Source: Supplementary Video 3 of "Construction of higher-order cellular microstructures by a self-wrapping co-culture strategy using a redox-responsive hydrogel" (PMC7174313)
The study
The authors grow a confluent sheet of mouse NIH3T3 fibroblasts on a PEG-based hydrogel whose disulfide links are cut by a mild reductant, cysteine. They place other cells and particles on the sheet and test whether this can be used to build 3D co-cultures.

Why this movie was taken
It films the co-culture with all components. On the NIH3T3 sheet are HepG2 spheroids (human liver carcinoma cells, 15 per well; spheroids averaged about 119 µm across when harvested), human umbilical vein endothelial cells (HUVECs, 4000 per well) and about 50 collagen beads. The hydrogel is treated with 20 mM cysteine. Single-panel greyscale transmitted-light time-lapse, 4x magnification; no fluorescent marker is described. The printed clock (read as h:mm:ss) runs from 0:06:20 to 0:14:50, probably counted from cysteine addition, though this is not stated; distinct frames are about 5 s apart, estimated from the frame count. No scale bar. The components are not labelled in the frames.

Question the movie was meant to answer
What happens to the cell sheet and to the components placed on it after cysteine is added, and when?

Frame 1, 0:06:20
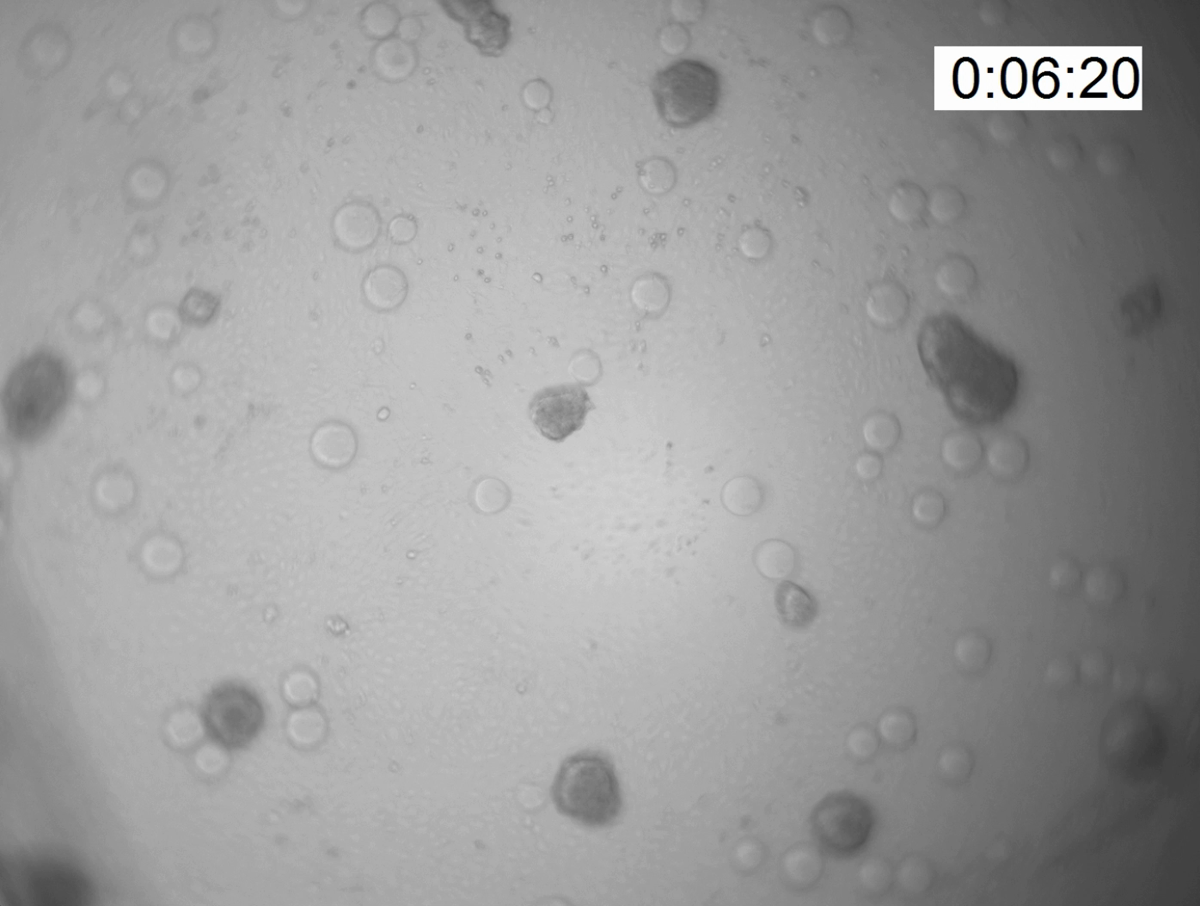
The fibroblast sheet is still spread flat across most of the field, but its margin is already lifting at lower left. A blurred, out-of-focus band crosses that corner and encloses a dark body, probably a spheroid. Elsewhere, faint, fine texture from thin, closely packed NIH3T3 cells runs on with no visible tear or fold. Scattered over the sheet are dense, dark, rough-surfaced bodies, probably HepG2 spheroids, whose many cell layers absorb and scatter light. The smooth, translucent spheres are probably the collagen beads, and the small specks and clumps may be HUVECs, some already attached, though debris would look similar. Spheroids and beads lie far apart, apart from a few chance contacts, so nothing is yet gathering them in the centre.

Fibroblasts normally pull on their substrate through actomyosin linked to integrin adhesions, and on each other through cadherin junctions. A sheet on an intact gel therefore holds tension that the gel resists. Cysteine should cut the gel's disulfide crosslinks by thiol–disulfide exchange, removing that resistance while largely sparing the cells' own adhesions. The experiment asks whether the freed sheet then contracts as one tissue and carries its passengers with it. The lifting corner suggests release has begun there. Crosslinks elsewhere may also be breaking, but a gel can lose many before it gives way, so a flat centre does not mean the chemistry has not begun.

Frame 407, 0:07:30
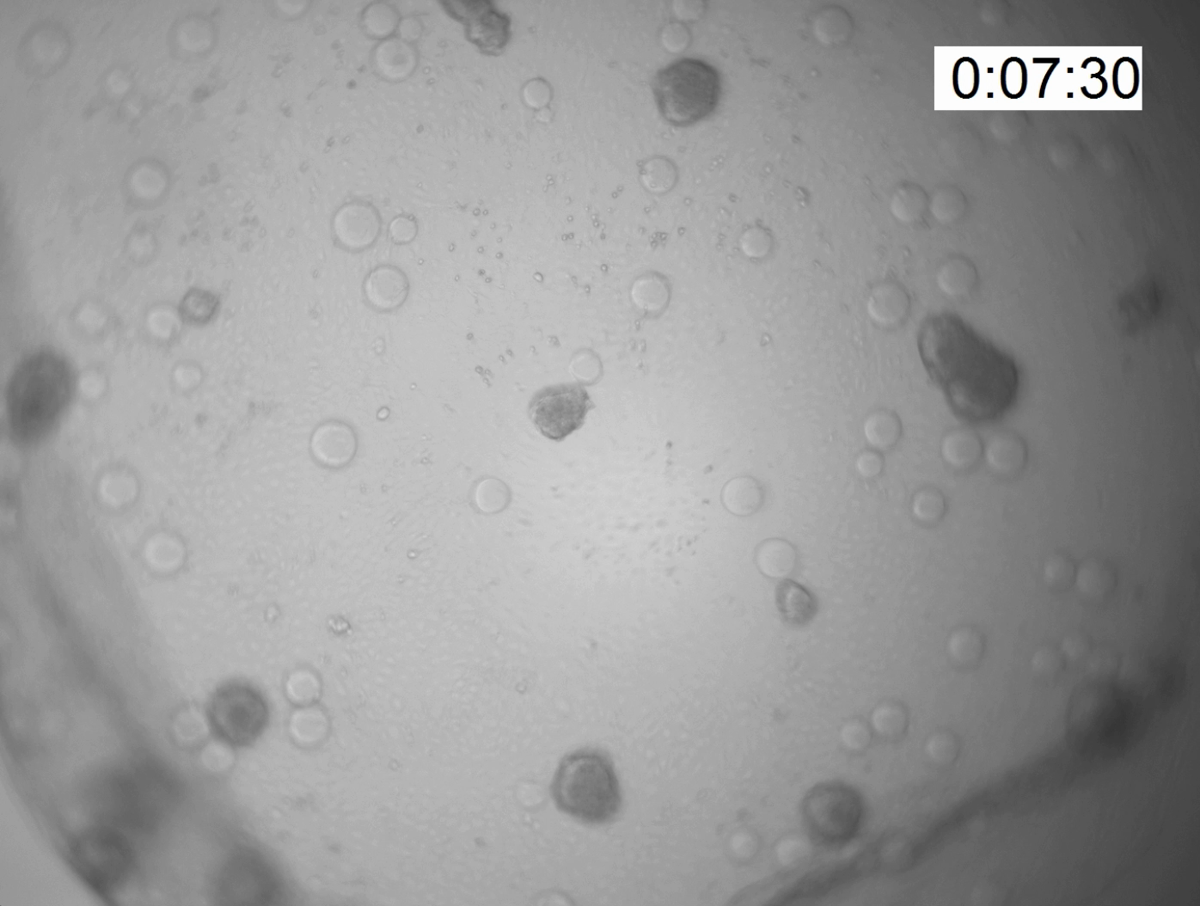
The fibroblast sheet is coming free at its margin and drawing inward, while its centre still holds. Blurred, thickened bands advance steadily from the lower left and lower right, probably the sheet's edge lifting and curling out of focus. At lower left the edge has swept dark bodies, probably spheroids, inward with it. At lower right a spheroid and nearby beads shift toward the centre by up to about half a spheroid diameter, largely keeping their arrangement, so the sheet seems to carry them. Central spheroids, beads and cell texture barely move, which argues against fluid flow or stage drift.

A rim cell has no outward neighbour to balance the sheet's pull, so the margin should peel first once cysteine weakens the gel beneath. In other work, NIH3T3 sheets leaving an intact silicone substrate also peel from their edges (PMC13274700). Faster gel breakdown at the edge could add to this.

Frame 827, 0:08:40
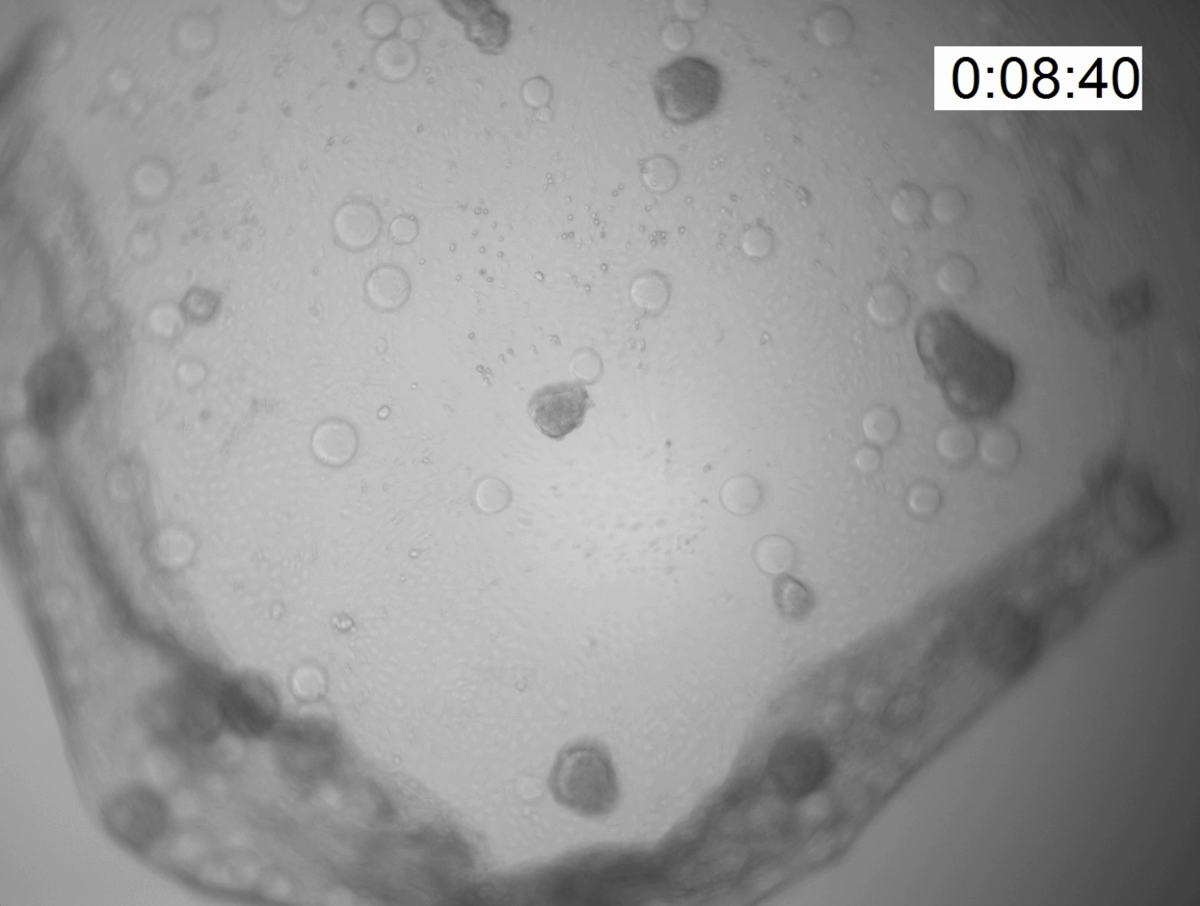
The fibroblast sheet is now folding over on itself around much of its margin, turning the peeled rim into a thick flap that envelops its cargo. At lower left and lower right the flap has a clear outer border with empty ground beyond it, and spheroids and beads show through its overlapping layers. Cargo is both carried and overtaken. At lower right one spheroid travels inward by about its own diameter, and another, farther out, by nearly two, so they move with the freed tissue. At lower left a spheroid ahead of the fold moves only about a quarter diameter while the inner edge reaches it and covers neighbouring beads, so there the flap rolls over the cargo. New folds at both upper sides suggest release is spreading around the sheet.

The rim stays continuous and its outer border is nearly straight in places, as expected if tension passes between cells through intact junctions. The flap probably curls upward, with the cargo inside, though this view cannot exclude tucking underneath. The centre keeps its texture and positions, so it probably remains gel-bound; steady advance suggests progressive peeling rather than sudden release.

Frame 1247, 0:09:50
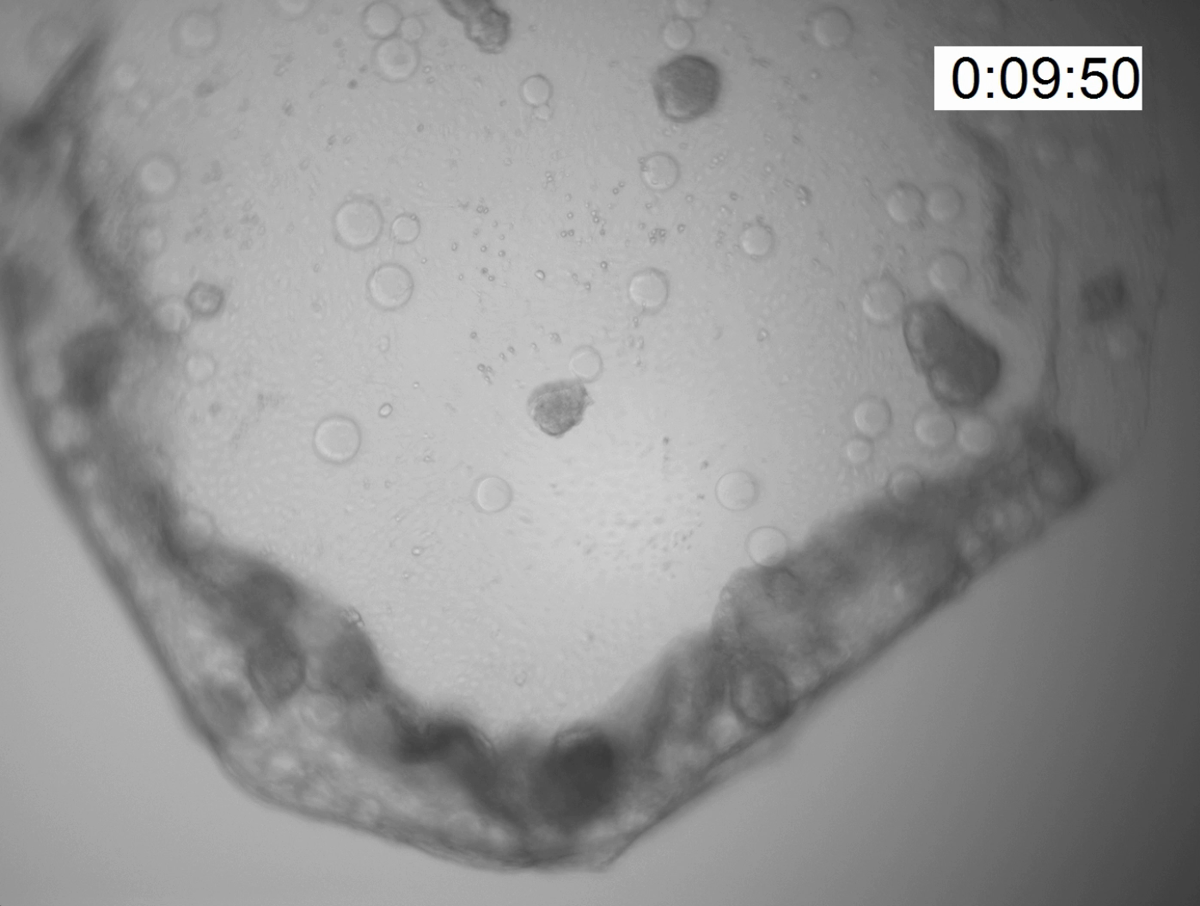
The freed margin keeps rolling inward, folding more of the fibroblast sheet and its passengers into a thickening rim. Along the lower rim the inner edge advances about two spheroid diameters and engulfs the bottom spheroid, which itself moves less than a quarter diameter, while a smaller dark body and a bead are also covered. Cargo ahead of the fold is therefore overtaken. Spheroids already inside are carried: at lower left and lower right they move about 0.7 to 1.9 diameters inward, with those near the outer border moving farthest. That border also retreats, by about one to two diameters, baring the ground behind. This is roughly 2 µm per second if spheroids are near 119 µm, or about 3 µm per second if the field matches the scale-barred companion movie, also 4x. Either is far faster than fibroblasts crawl, so tension stored before release is the likelier driver. Actomyosin may have built it, but NIH3T3 sheets peeled in other work still shrank under Rho-kinase or actin inhibitors (PMC13274700), so passive elastic recoil could contribute.

At right, a thin line, probably a stretched crease of sheet, joins the flap's tip to tissue above it, and the upper folds sharpen and move inward. Beads and the large spheroid near them shift slightly inward, suggesting the sheet beneath is loosening or being tugged. The central spheroid stays put, so the centre probably remains attached.

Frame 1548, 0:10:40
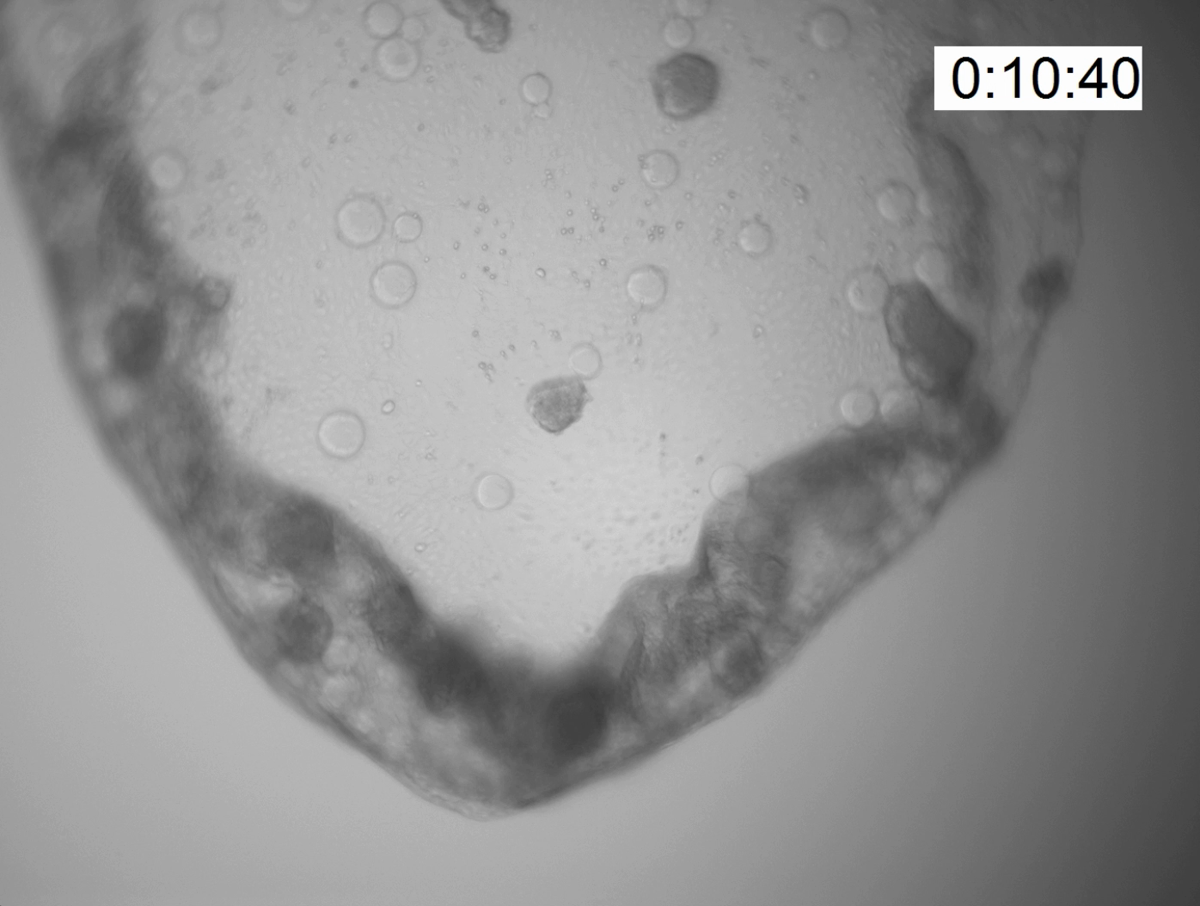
The freed fibroblast rim is hauling its cargo inward as well as rolling over it. The newly engulfed bottom spheroid now moves most of its own diameter toward the centre, in step with the flap's outer border, and the lower-left spheroids travel about half to one diameter while roughly keeping their spacing. A spheroid passed over by the fold is thus caught up and carried, though beads just ahead are still being covered.

Release has spread along the right side, where the margin now has a distinct outer border. The flap's tip and a small dark body are drawn inward there, while the large spheroid and its neighbouring beads follow less far. The angular outline is becoming smoother in places, as expected if tension is shared along a continuous rim. Fine creases in the lower-right flap suggest that the shortening tissue is buckling.

The interior has begun to yield slightly. The central spheroid moves only about a twentieth of its diameter, but beads on opposite sides of the open area converge, shortening the sheet across its width by about 1% in 50 s and leaving its length almost unchanged. The gel probably still holds much of the centre, but not rigidly.

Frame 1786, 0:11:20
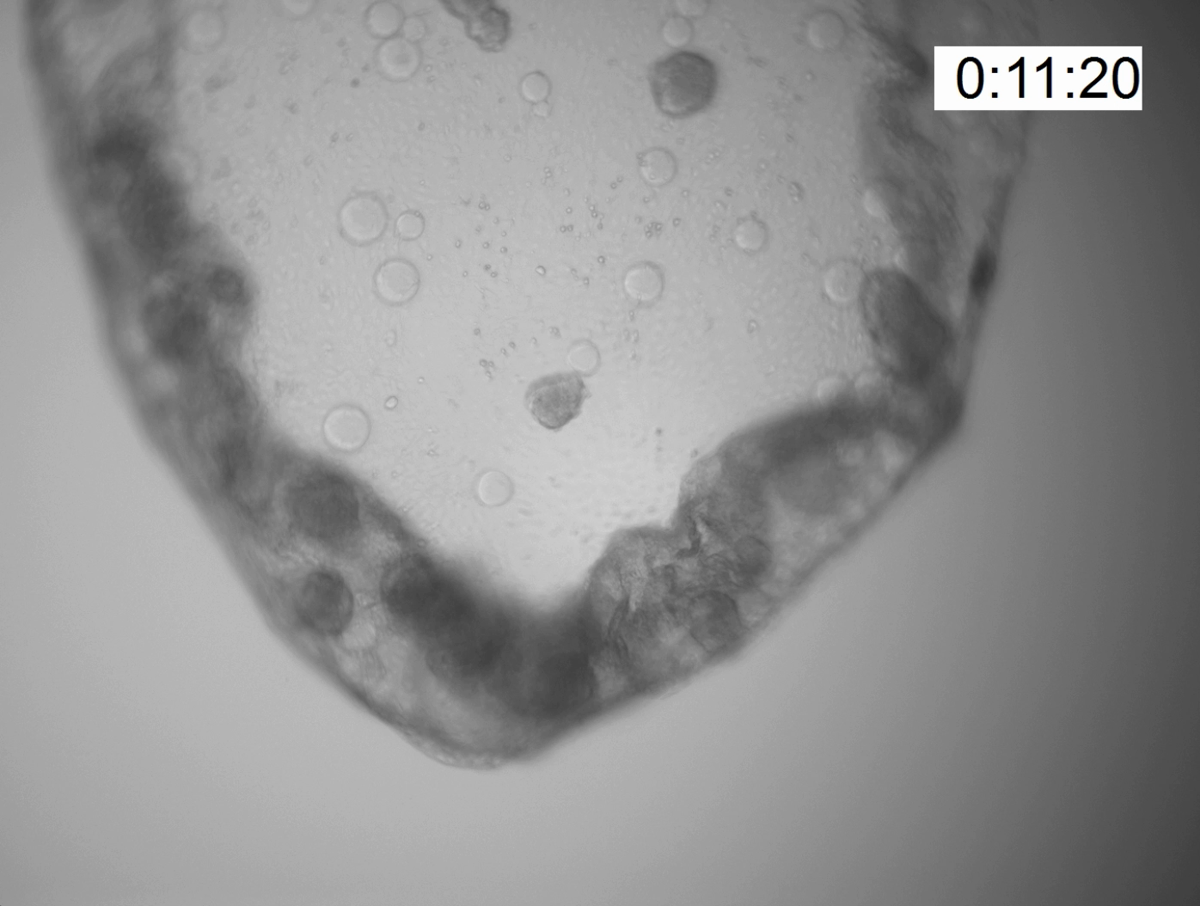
The fibroblast rim is now contracting as a continuous, roughly V-shaped band around the sheet's lower part, pulling in and compacting its cargo. At its lowest point, the inner and outer borders both advance by nearly a spheroid diameter, so the whole roll travels inward with little widening. That is about one diameter per minute, close to the previous interval's rate, suggesting steady peeling rather than sudden release. The lower-left spheroids move about half a diameter with it, and farther up the left side a spheroid closes on its smaller neighbour. Several beads just ahead are covered.

Along the right margin, the small dark body goes from compact to a narrow spindle aligned with the straightening border. Tension along that edge may be stretching it, although tilting of the lifted sheet could also present it edge-on. The large right spheroid and nearby beads follow inward, so traction now extends ahead of the fold. It reaches the interior too: individual central beads shift little, but those on opposite sides converge, shortening the sheet across by about 2% in 40 s with almost no change lengthwise. Remaining gel attachment probably resists the pull without holding the centre fixed.

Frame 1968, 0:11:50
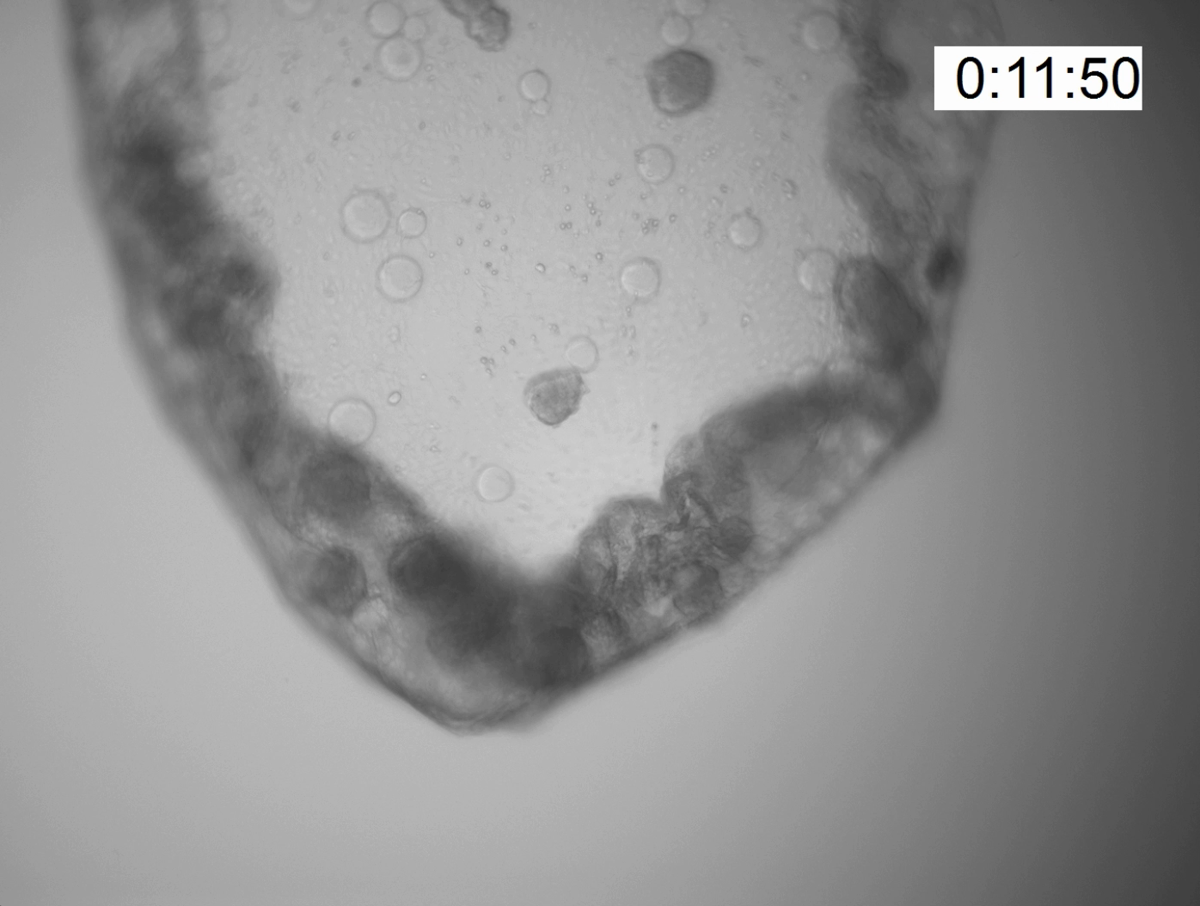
The fibroblast rim keeps closing in from the left, right and bottom together, carrying its enclosed spheroids with it. Its lowest point advances about half a spheroid diameter in 30 s, again about one diameter per minute, and the inner and outer borders move by similar amounts, so peeling still appears steady.

Inward movement fades with distance from the fold. Beside the right margin, the large spheroid and adjacent bead move together by about a third to half a spheroid diameter; the next bead inward moves far less, and the central spheroid hardly at all. Beads on the left of the open area move right while those on the right move left, so the sheet itself shortens across by about 2% in these 30 s, with little change lengthwise. That gradient and convergence suggest tension transmitted into the unfolded sheet but resisted by remaining attachment, perhaps to a softened, deforming gel.

The small dark body at the right border becomes plumper again as it moves inward. Its spindle shape was therefore temporary, making a changing viewing angle as the edge turns more likely than sustained stretching, though local relaxation remains possible.

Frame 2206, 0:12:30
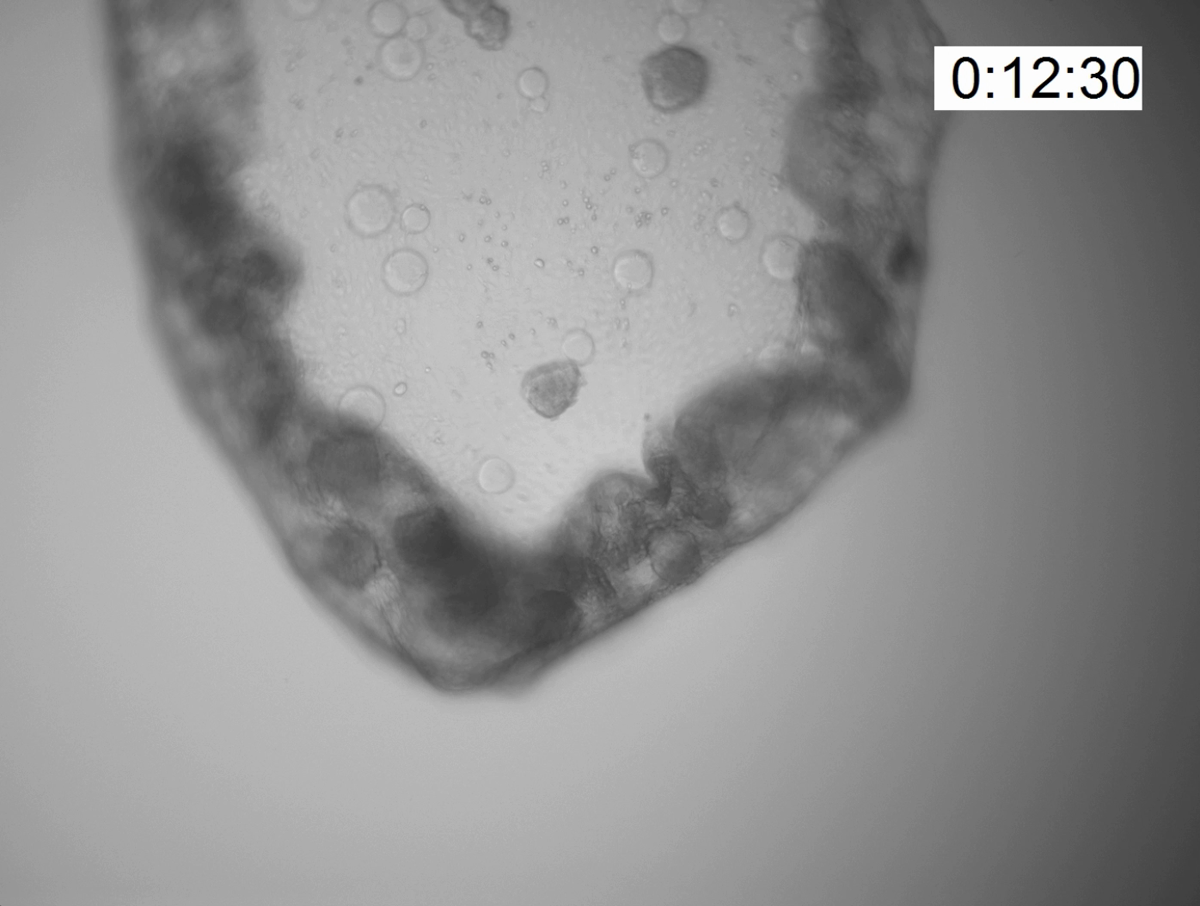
The sheet's interior is shortening faster along with its rim, so the centre is yielding more clearly. Beads on the left of the open area shift slightly right, those on the right shift left, and the central spheroid and the bead below it move up. The steps are small, mostly about a tenth of a spheroid diameter, but they converge, so drift or one-way flow cannot explain them. The sheet loses about 4% of its width in 40 s and only about 1–2% of its length. Probably stored tension is compressing a sheet whose gel support is softening or only partly attached.

The rim still moves much faster. Its lowest point rises by roughly half a spheroid diameter in 40 s, slightly slower than before, and both side borders close inward. The enclosed spheroids largely keep their arrangement, while the large right spheroid and its neighbouring bead travel together by about half a diameter. A bead at lower left shifts only slightly as the roll begins to overlap it, so carrying and overtaking still work side by side.

